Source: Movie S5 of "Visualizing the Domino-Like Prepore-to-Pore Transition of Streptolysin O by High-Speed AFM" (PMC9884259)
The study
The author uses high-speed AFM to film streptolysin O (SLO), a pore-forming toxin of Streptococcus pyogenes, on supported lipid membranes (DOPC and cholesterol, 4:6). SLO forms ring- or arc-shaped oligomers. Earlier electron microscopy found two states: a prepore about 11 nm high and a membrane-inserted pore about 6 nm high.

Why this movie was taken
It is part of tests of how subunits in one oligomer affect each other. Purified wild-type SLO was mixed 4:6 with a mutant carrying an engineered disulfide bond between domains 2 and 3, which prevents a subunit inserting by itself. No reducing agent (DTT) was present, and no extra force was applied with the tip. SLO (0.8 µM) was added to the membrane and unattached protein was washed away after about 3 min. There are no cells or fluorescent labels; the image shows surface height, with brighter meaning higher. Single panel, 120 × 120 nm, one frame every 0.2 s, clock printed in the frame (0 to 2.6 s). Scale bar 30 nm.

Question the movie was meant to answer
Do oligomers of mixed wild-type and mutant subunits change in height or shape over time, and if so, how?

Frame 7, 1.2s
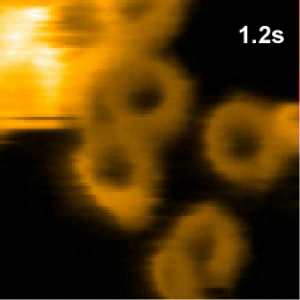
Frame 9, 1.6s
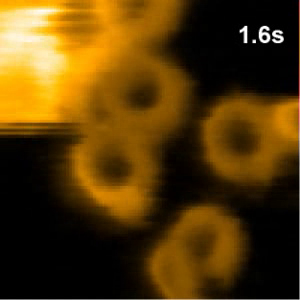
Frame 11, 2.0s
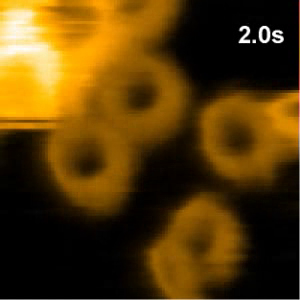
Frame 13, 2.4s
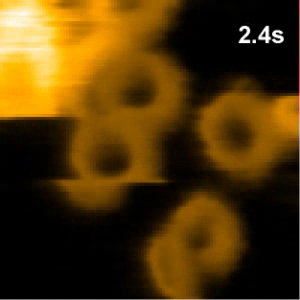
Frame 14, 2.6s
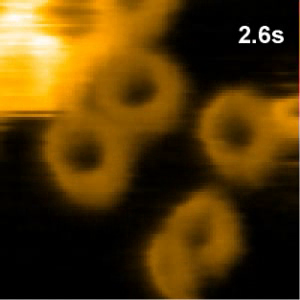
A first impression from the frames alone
The collapsed ring hops back and forth between two repeatable positions while its equally low neighbour stays put. Seen: the ring shifts about 10–11 nm as the last tall rim drops (1.8 to 2.0 s). Most of it is back near its 1.8 s place at 2.4 s, its far edge is displaced again within that same scan, and it is intact in the displaced place at 2.6 s. The isolated ring, crossed by many of the same scan lines, shows no offset. Inference: two recurrent sites rather than a random walk suggest two docking positions against the central ring and tall mass, or a ring the tip pushes and that springs back. Full loss of height therefore need not mean firm anchoring. Hairpins may be inserted only partly, or a real pore may simply slide in fluid lipid.

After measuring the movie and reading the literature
A collapsed toxin ring jumps sideways and back
In one film, one bacterial toxin ring that had just dropped to its low, pore-like height shifted about 10 nm sideways, back, and sideways again while three neighbours stayed put; rings at this height are already known to slide, and whether the scanning tip pushed this one is untested.

When the last tall part of one hybrid streptolysin O ring drops to the height of its neighbours, the ring also moves sideways. This is real, but it is one ring of four measured, in one movie, with three transitions. Relative to the central ring, its hole sits at -24 px in frame 10, -54 and -52 in frames 11-12, -26 in frame 13 and -53 in frame 14: two sites 10-12 nm apart, each revisited within about 0.8 nm in x. Three other oligomers stay within 2 px in x, so drift and scanner faults fail. Frame 13 catches one hop: top at one site, bottom at the other, joined by about one scan line covering both.

Some measurements weaken 'two repeatable positions'. The fully low ring visited the first site once. While partly tall, it wandered about 2 nm there. The last hop has 1.7 nm of vertical motion. The order inside frame 13 is also open: in wild-type Movie S3, cut frames have their lower part at the earlier position, and S7 agrees weakly, so upward scanning is simpler. Then frame 13 shows the ring leaving the displaced site, opposite to the first reader's order.

What does the hop mean? The tests that would decide, varied force and a rotated scan axis, do not exist in these movies. The ring looks fully collapsed: rim as bright as low neighbours, hole as dark or darker. About three of four wild-type low rings in S3 also relocate by tens of nanometres, in x and y, though their identities are uncertain. This removes the special link to shallow insertion, without excluding it. It supports the milder point that low height need not mean firm anchoring, which the author already reports: pore-state oligomers diffuse (Fig. S3).

For a tip nudge: all three hops lie near the scan axis, and the joining line covers both footprints, implying motion with the tip (inference). Against: two of three hops left no cut, the first coincided with loss of the tall rim, neighbours did not move, and S3 jumps are not along x only. I put tip-assisted sliding near 50% and spontaneous sliding near 35%. Specific docking is unlikely, since centre distance changes from 29 to 33-34 nm.

There-and-back hopping was seen in none of five other movies opened. Nearest prior work is the source paper itself, then suilysin and perfringolysin mobility. What is left as new is one small event of a known kind.

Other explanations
(1) Spontaneous sliding, perhaps set off by the last rim's drop (about 35%). For: first hop coincides with the drop; S3 jumps are not along x only. Against: 3 of 3 hops lie near the scan axis.
(2) Specific docking sites on the central ring or tall mass (about 10%). For: recurrence within about 0.8 nm. Against: three transitions in one ring; site A wandered about 2 nm earlier; centre distance is 29.0 and 29.4 nm at A but 33.3-34.3 nm at B, so not rolling at fixed contact. Simple steric stops would also recur.
(3) Shallow or partial hairpin insertion (about 4%). For: locked mutant subunits are in the mix. Against: rim and hole brightness match low neighbours; wild-type low rings in S3 also jump. Hairpins are not visible to AFM, so this is not excluded.
(4) Drift, scanner error or splice (<1%): other objects do not shift.

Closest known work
Nearest: PMC9884259 (source, opened): pore-state SLO oligomers diffuse and bind (Fig. S3, Movie S3). Left as new: only that one hybrid ring made a there-and-back shift of about 10 nm just after collapse.
PMC4381977 (suilysin AFM, passages opened): prepores more mobile and flexible than pores. Differs: slower frames, no hopping of inserted rings in the passages read.
PMC10086847 (perfringolysin O tracking, passages opened): complexes diffuse and merge; mobility drops with insertion. Differs: fluorescence, micrometre scale, no tip.
PMC4841516 (listeriolysin O HS-AFM, passages opened): lateral propagation of inserted toxin during membrane disruption. Differs: destructive line action.
PMC7496922 (HS-AFM tip effects, passages opened): lateral tip forces suggested to disturb bound proteins. Differs: streptavidin on DNA origami.

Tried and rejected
Box-wise phase correlation was pulled by the tall mass and a fixed-box hole search followed box corners; replaced by template matching and hand-set hole boxes. Automatic tracking in S3 lost identity when rings jumped, and its bright reference blob also gave spurious steps, so only hole positions are used. Scan direction from edge widths was uninformative for the small ring (17.5 against 17.0 px). S7 frame 7 suggests bottom-to-top scanning, but its display is rescaled. Tip push and spontaneous sliding could not be separated.

